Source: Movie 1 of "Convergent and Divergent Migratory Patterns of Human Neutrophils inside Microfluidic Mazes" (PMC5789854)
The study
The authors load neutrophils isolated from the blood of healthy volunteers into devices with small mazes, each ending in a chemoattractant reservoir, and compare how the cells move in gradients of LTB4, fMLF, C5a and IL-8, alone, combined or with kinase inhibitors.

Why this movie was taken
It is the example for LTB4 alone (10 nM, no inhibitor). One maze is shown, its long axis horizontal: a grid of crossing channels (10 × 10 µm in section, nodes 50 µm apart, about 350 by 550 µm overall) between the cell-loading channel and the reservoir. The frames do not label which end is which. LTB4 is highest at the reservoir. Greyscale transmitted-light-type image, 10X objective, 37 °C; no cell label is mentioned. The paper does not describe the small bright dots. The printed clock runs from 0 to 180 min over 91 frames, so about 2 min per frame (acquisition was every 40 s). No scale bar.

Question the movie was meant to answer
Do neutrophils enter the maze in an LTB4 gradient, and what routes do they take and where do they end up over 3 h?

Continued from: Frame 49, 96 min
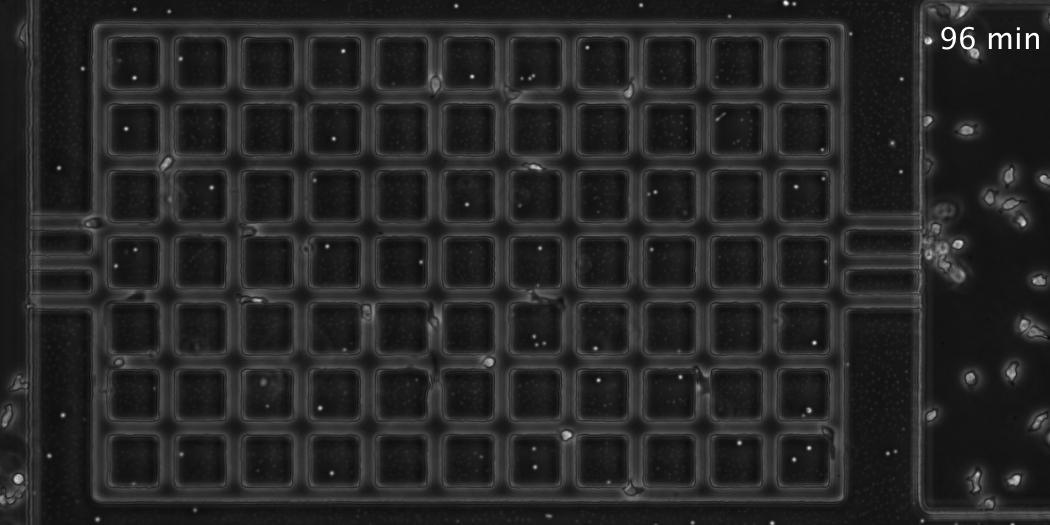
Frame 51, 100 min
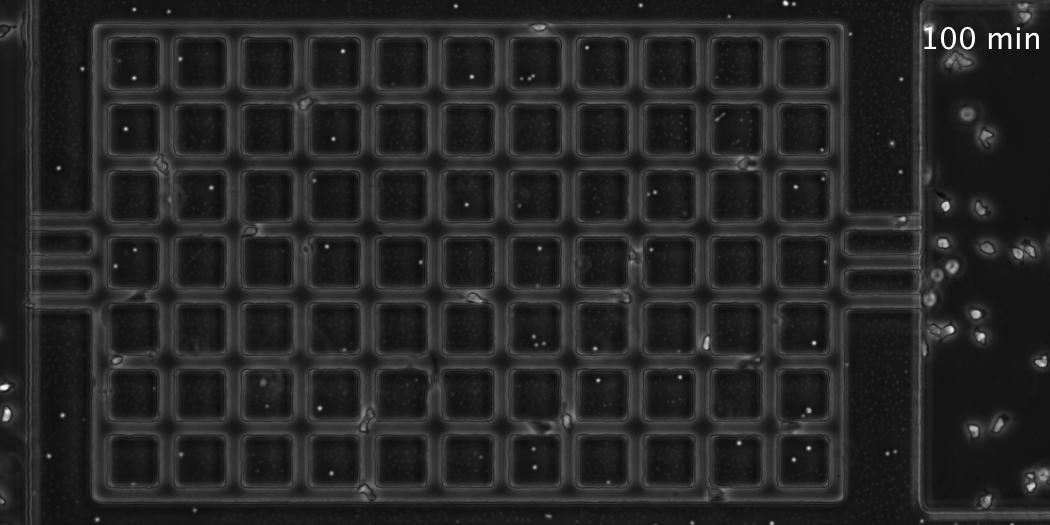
The neutrophils outside the exits came together only briefly: the group is still packed at 98 min, then loosens into mostly separate cells by 100 min. That favours chance crowding over LTB4-relayed swarming, although a short burst of local LTB4 cannot be excluded. The reservoir count remains near twenty-five.

One neutrophil sits in the upper exit channel by 98 min although no cell was near enough in the maze at 96 min to reach it at usual speeds. It probably came from the adjacent group, the best evidence yet for a brief return, but it is still near the mouth at 100 min.

In the maze, poor choices are being corrected. The bottom-lane runner resumes toward the reservoir, about 25–40 µm per 2 min, and the angular cell turns into a forward lane. The far-edge cell instead gives up the downward corner and draws back into the lower lane, away from the reservoir. The latest entrant climbs the loading-side edge, then turns forward. No fresh cell is evident in the entry channels.

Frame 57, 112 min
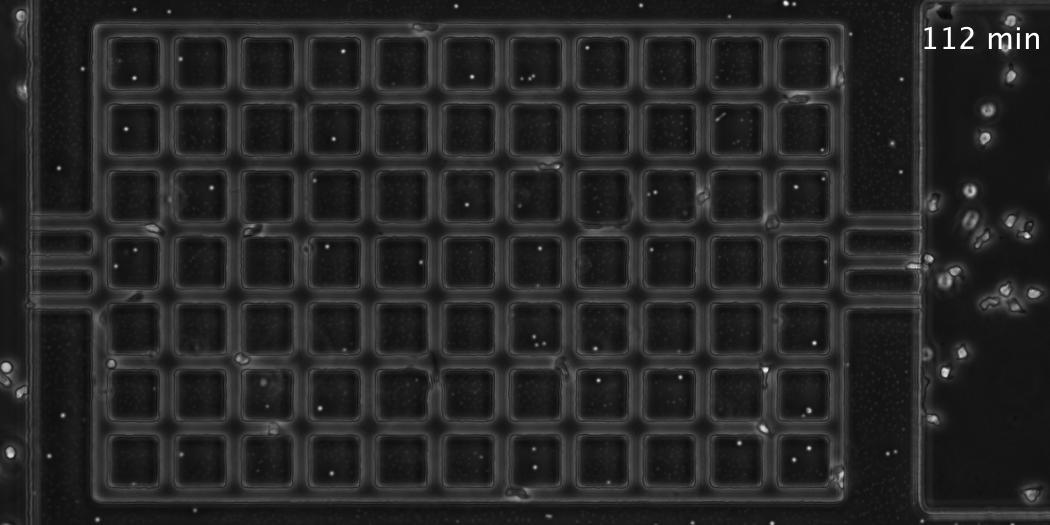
The neutrophils draw together again outside the upper and middle exits, where about ten crowd by 106 min. By 108 min many separate and five trail outward from the middle exit in an arc, which loosens by 112 min. The tightest spot at 106 min holds about seven cells within 25 µm, against four or five expected from randomly placed cells at the same crowding, so chance near the exits could produce it. Brief LTB4 relay, repeated delivery or contact remain possible, and no stable swarm forms. The reservoir count fluctuates around 20–25.

The upper-exit cell has left its channel by 102 min, so any return was brief. Guidance still fails near the exits: a cell beside the middle mouth at 104 min probably passes the upper exit and climbs the far edge to the top row by 110 min, while others linger around the lower far corner. Another probably crosses the middle exit between 110 and 112 min.

Recruitment revives modestly, with two cells in the lower entry at 106 min and another in the middle entry at 110 min. These entrants spread into forward lanes and cross-lanes, so fresh cells still respond.

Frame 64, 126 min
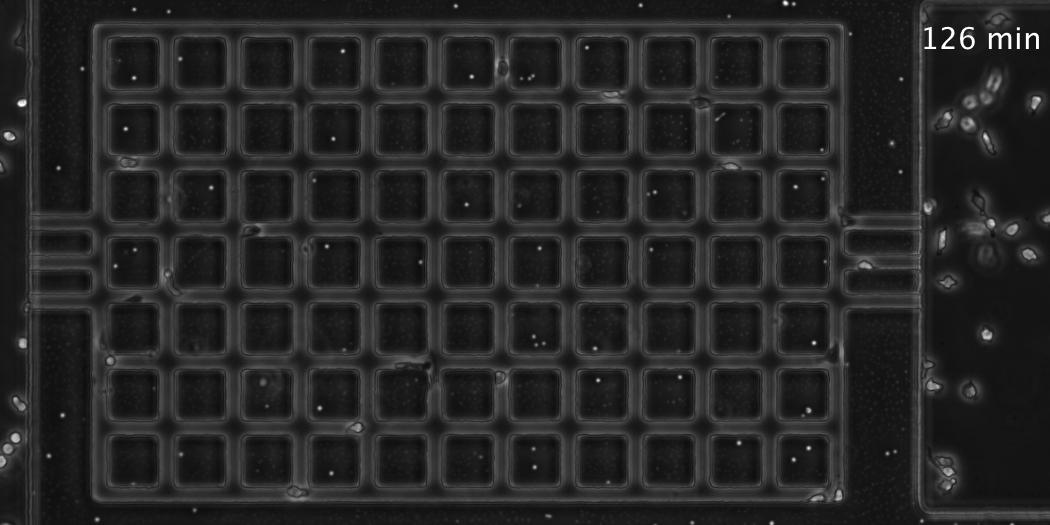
The neutrophils still find the exits, often after detours. The cell that climbed the far edge probably turned back by 114 min, so that error was reversible. At 116 min all three exit channels are occupied, then clear by 120 min. Some occupants may have re-entered from the reservoir, since cells sat just outside at 114 min. Another cell probably descends from the top far corner after 120 min, reaching the upper exit's inner mouth by 126 min. Cells linger in the lower far corner, where guidance is probably weak.

Recruitment continues: a lower entrant seen at 116 min probably works down to the bottom lane, then runs about 60 µm in 2 min. One in the upper entry at 120 min climbs the loading edge and turns forward. A body in the third column stays in place but changes shape, so it is a stalled, probably living neutrophil.

In the reservoir, groups keep re-forming outside the middle exit, including a star-like convergence at 126 min. It is little denser than random crowding would give, so local LTB4 release is possible but not needed to explain it, and the groups do not grow steadily; the count stays just over twenty.

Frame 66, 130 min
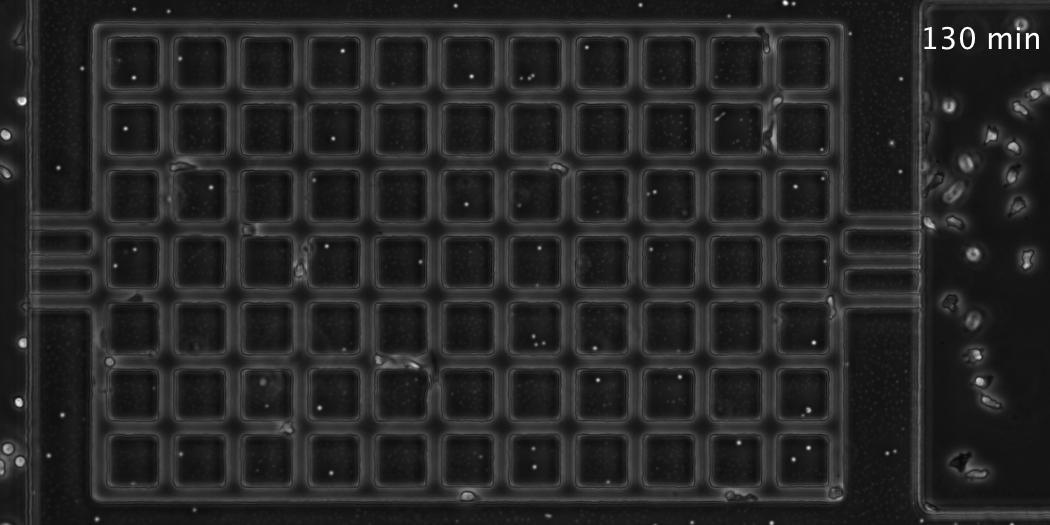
The neutrophils now differ sharply in how well they are guided. A bottom-lane cell runs about 60 then 70 µm per 2 min toward the source, and another descends a cross-lane from the top row and turns forward. Yet some cells travel backward: one near the lower rows retreats about 25 µm per 2 min, and one leaves the lower far corner back along the bottom lane, while another stays there. Most likely, weak LTB4 differences far from the exits let an established front persist in the wrong direction.

Three cells reach the cross-lane before the last column by 130 min, at least one having turned away from the exit rows. Mutual attraction or chance could explain this. The occupants of the upper and middle exits have probably been delivered by 128 min, and a far-edge cell climbs slowly to the lower exit's inner mouth.

The reservoir's star-like group has dispersed by 128 min. Cells regroup near the upper exit, then loosen by 130 min, still without sustained swarming; the count stays just over twenty. No new entrant is evident.

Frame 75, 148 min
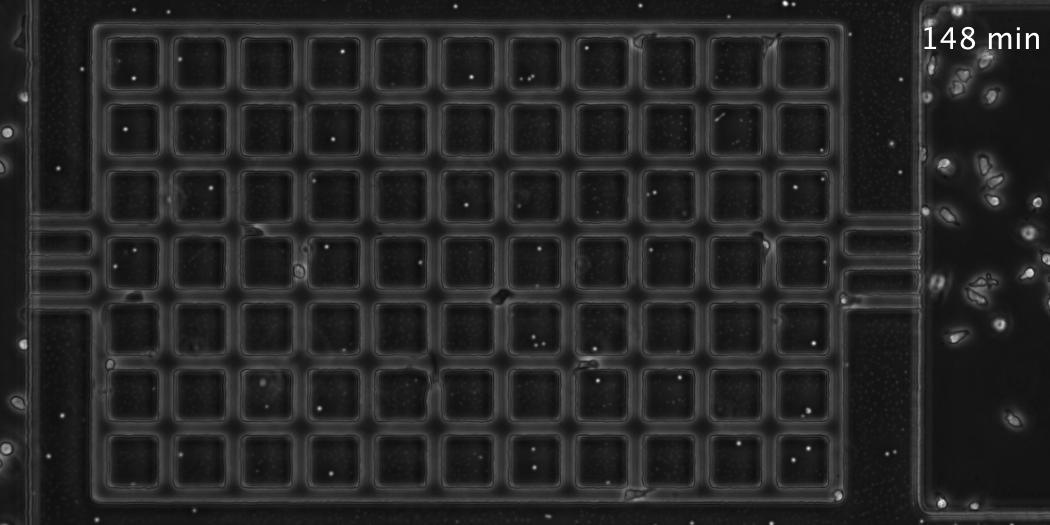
The remaining neutrophils keep reaching the LTB4 reservoir while recruitment has apparently stopped: no cell is seen passing the entry channels, although a faint, probably flattened one pokes into the lower entry at 138–140 min and draws back. Cells left in the loading channel are mostly round and now scarcely move, so lost polarity there probably matters as well as falling supply. The entrant of 120 min probably squeezes past the stalled third-column cell by 138 min, turns into the next cross-lane and itself stops from about 142 min, so crawling neutrophils can stall in the early maze.

The three-cell gathering breaks up by 132 min, so any mutual attraction was brief. Two of its members are probably those in the upper and middle exits at 136 min. A far-edge cell climbs about 65 µm between 140 and 142 min, then crosses the lower exit by 144 min, showing that guidance near the exits still works.

Elsewhere it often fails. Cells linger around the top far corner until 144 min, and one probably backs up a column by 148 min. A bottom-lane cell appears to run about 35 µm/min, then stalls, whereas lower-lane cells climb cross-lanes toward the exit rows. Weak local gradients could explain these mixed choices.

Reservoir cells form an outward file at 140 min, which scatters by 142 min, and a small star-like group by 148 min. No sustained swarm develops.

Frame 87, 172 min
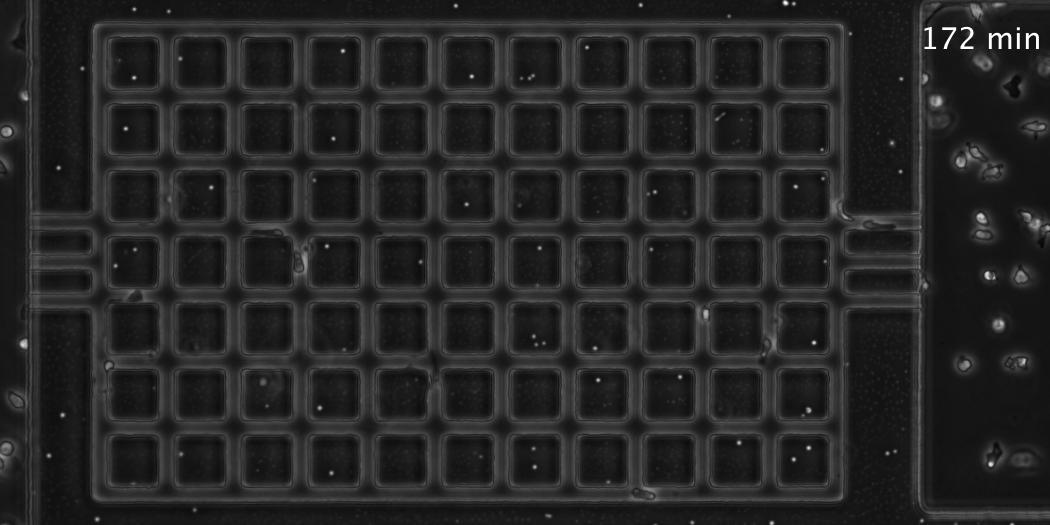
The LTB4-responsive neutrophils have almost finished draining toward the reservoir, and no new entrant is evident. The far-edge cells probably climb or descend toward the exit rows: the two at the top have left that lane by 152 min, and the lower-corner cell climbs the edge by 152–156 min. Cells reach the upper and lower exits by 164 min. Two lower-lane cells climb in steps toward those rows, but one has probably turned back down its cross-lane by 172 min, so late guidance is patchy. Two cells occupy the upper exit at 172 min; one lacks a certain predecessor, so a brief return remains possible.

What remains is mostly immobile. The bottom-lane cell changes shape but barely shifts after its earlier stall, and several stalled cells in the early columns hold position throughout. Cells visible in the loading channel also hardly move, favouring poor responsiveness there, although a weak local gradient could explain it too.

Reservoir neutrophils keep moving and regrouping, notably at 156–160 and 166 min, then spread out; about twenty remain visible, without a sustained swarm.

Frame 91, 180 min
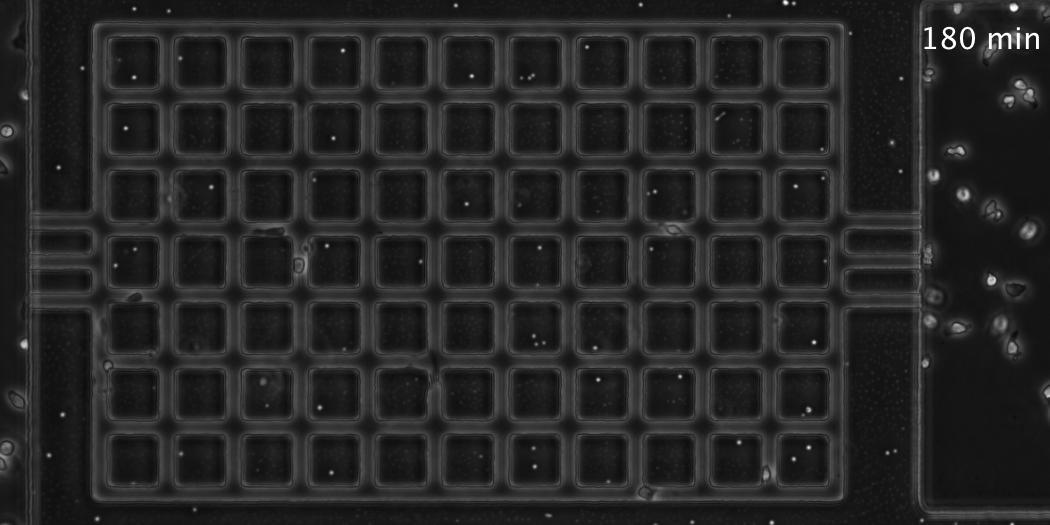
The last responsive neutrophils still reach the LTB4 source, but guidance is fallible even beside the exits. One upper-exit cell is delivered by about 176 min. Its partner at the inner mouth backs up the far edge, slips into the adjoining lane, then is probably the cell crossing the middle exit at 178 min and at its outer mouth by 180 min. Another climbs to the upper-exit row by 176 min, then turns away from the reservoir. The climber that had turned back keeps going, descending about 100 µm toward the bottom. Shallow or flattened gradients could let chance fronts win.

The stalled bottom-lane cell changes shape without travelling, so it is alive but not progressing; the stalled early-column cells and loading-channel cells hardly move. About twenty motile cells remain visible in the reservoir, with no lasting swarm. Over 3 h, neutrophils crossed toward LTB4 by varied routes, with strong net retention at the source.

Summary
Human neutrophils sense LTB4 through BLT1. From other work, this receptor drives an actin-rich front and a contractile rear that together let a confined cell crawl. Here the cells gathered at the loading side while the maze stayed empty through 8 min, then reached the inner ends of the entry channels by 12 min. The leaders advanced at about 13–20 µm/min, fanned out to both long edges, and reached the far side by 40 min. The first was in the reservoir by 44 min. Visible reservoir cells rose from about eight at 48 min to about thirty at 74 min, then settled near 20–25 as some probably crawled out of view.

After 60 min the maze thinned and entry fell to a trickle, with the last entrant seen at 120 min. By about 140 min the cells left in the loading channel were mostly round and nearly motionless. Late cells in the maze moved stop-and-go, with fast runs, pauses at nodes and reversals. At 180 min a few cells remained in the maze, several of them stalled, while reservoir cells stayed motile without forming a lasting swarm.

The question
Yes: neutrophils enter the maze, and most that enter cross to the LTB4 reservoir. The movie answers entry and end point clearly. The 0 min frame shows an empty maze and reservoir, 24–48 min shows invasion and arrival, 60–74 min shows accumulation, and 180 min shows the maze nearly cleared and the reservoir still occupied.

Routes are answered only partly. Cells use most rows and many cross-lanes, including detours and backward steps (92–112 and 172–180 min), but unlabelled cells sampled every 2 min cannot all be followed. Net retention is strong, although brief returns and cells beyond view prevent an exact count. In the study's movie with C5a alone, cells enter and wander but none is seen in the reservoir by 178 min, so motility in such a maze does not by itself deliver cells within 3 h. That compares single movies, and without an attractant-free control the random share of migration remains unmeasured.

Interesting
1. Neutrophils crowd repeatedly outside the exits (96–98, 106 and 126 min), then disperse within minutes. The tightest groups hold about seven cells within 25 µm, against four or five expected if the cells were placed at random with the same crowding, which over so many frames chance can supply. Confidence is high that they disperse, low that LTB4 relay causes them. Test by blocking LTB4 synthesis, for example with a FLAP or 5-lipoxygenase inhibitor, with faster imaging.

2. Cells pause at nodes, one as a star reaching into several lanes (84–86 min), and others persist in wrong directions even near the source. Competing fronts and shallow local gradients could explain both. In other work, a neutrophil ahead in a narrow branch disturbs the gradient and raises hydraulic resistance, sending followers into the other branch [PMC7220926], which may add to the spread of routes. Confidence is moderate, because identities are inferred. Test with a labelled actin or PI3K reporter, faster imaging and a tracer for gradient shape.

3. Some cells stay in the loading channel, and a few crawl into the early maze and stall there; one entrant of 120 min probably halts from about 142 min. They may be less responsive, damaged, or exposed to a weaker or steadier gradient: toward fMLF in other devices, recruitment levelled off near 90 min although the gradient persisted, apparently once it stopped changing with time [PMC5507070]. Confidence is high that they stall, low for the cause. Test with viability and BLT1 staining, then a fresh LTB4 gradient.

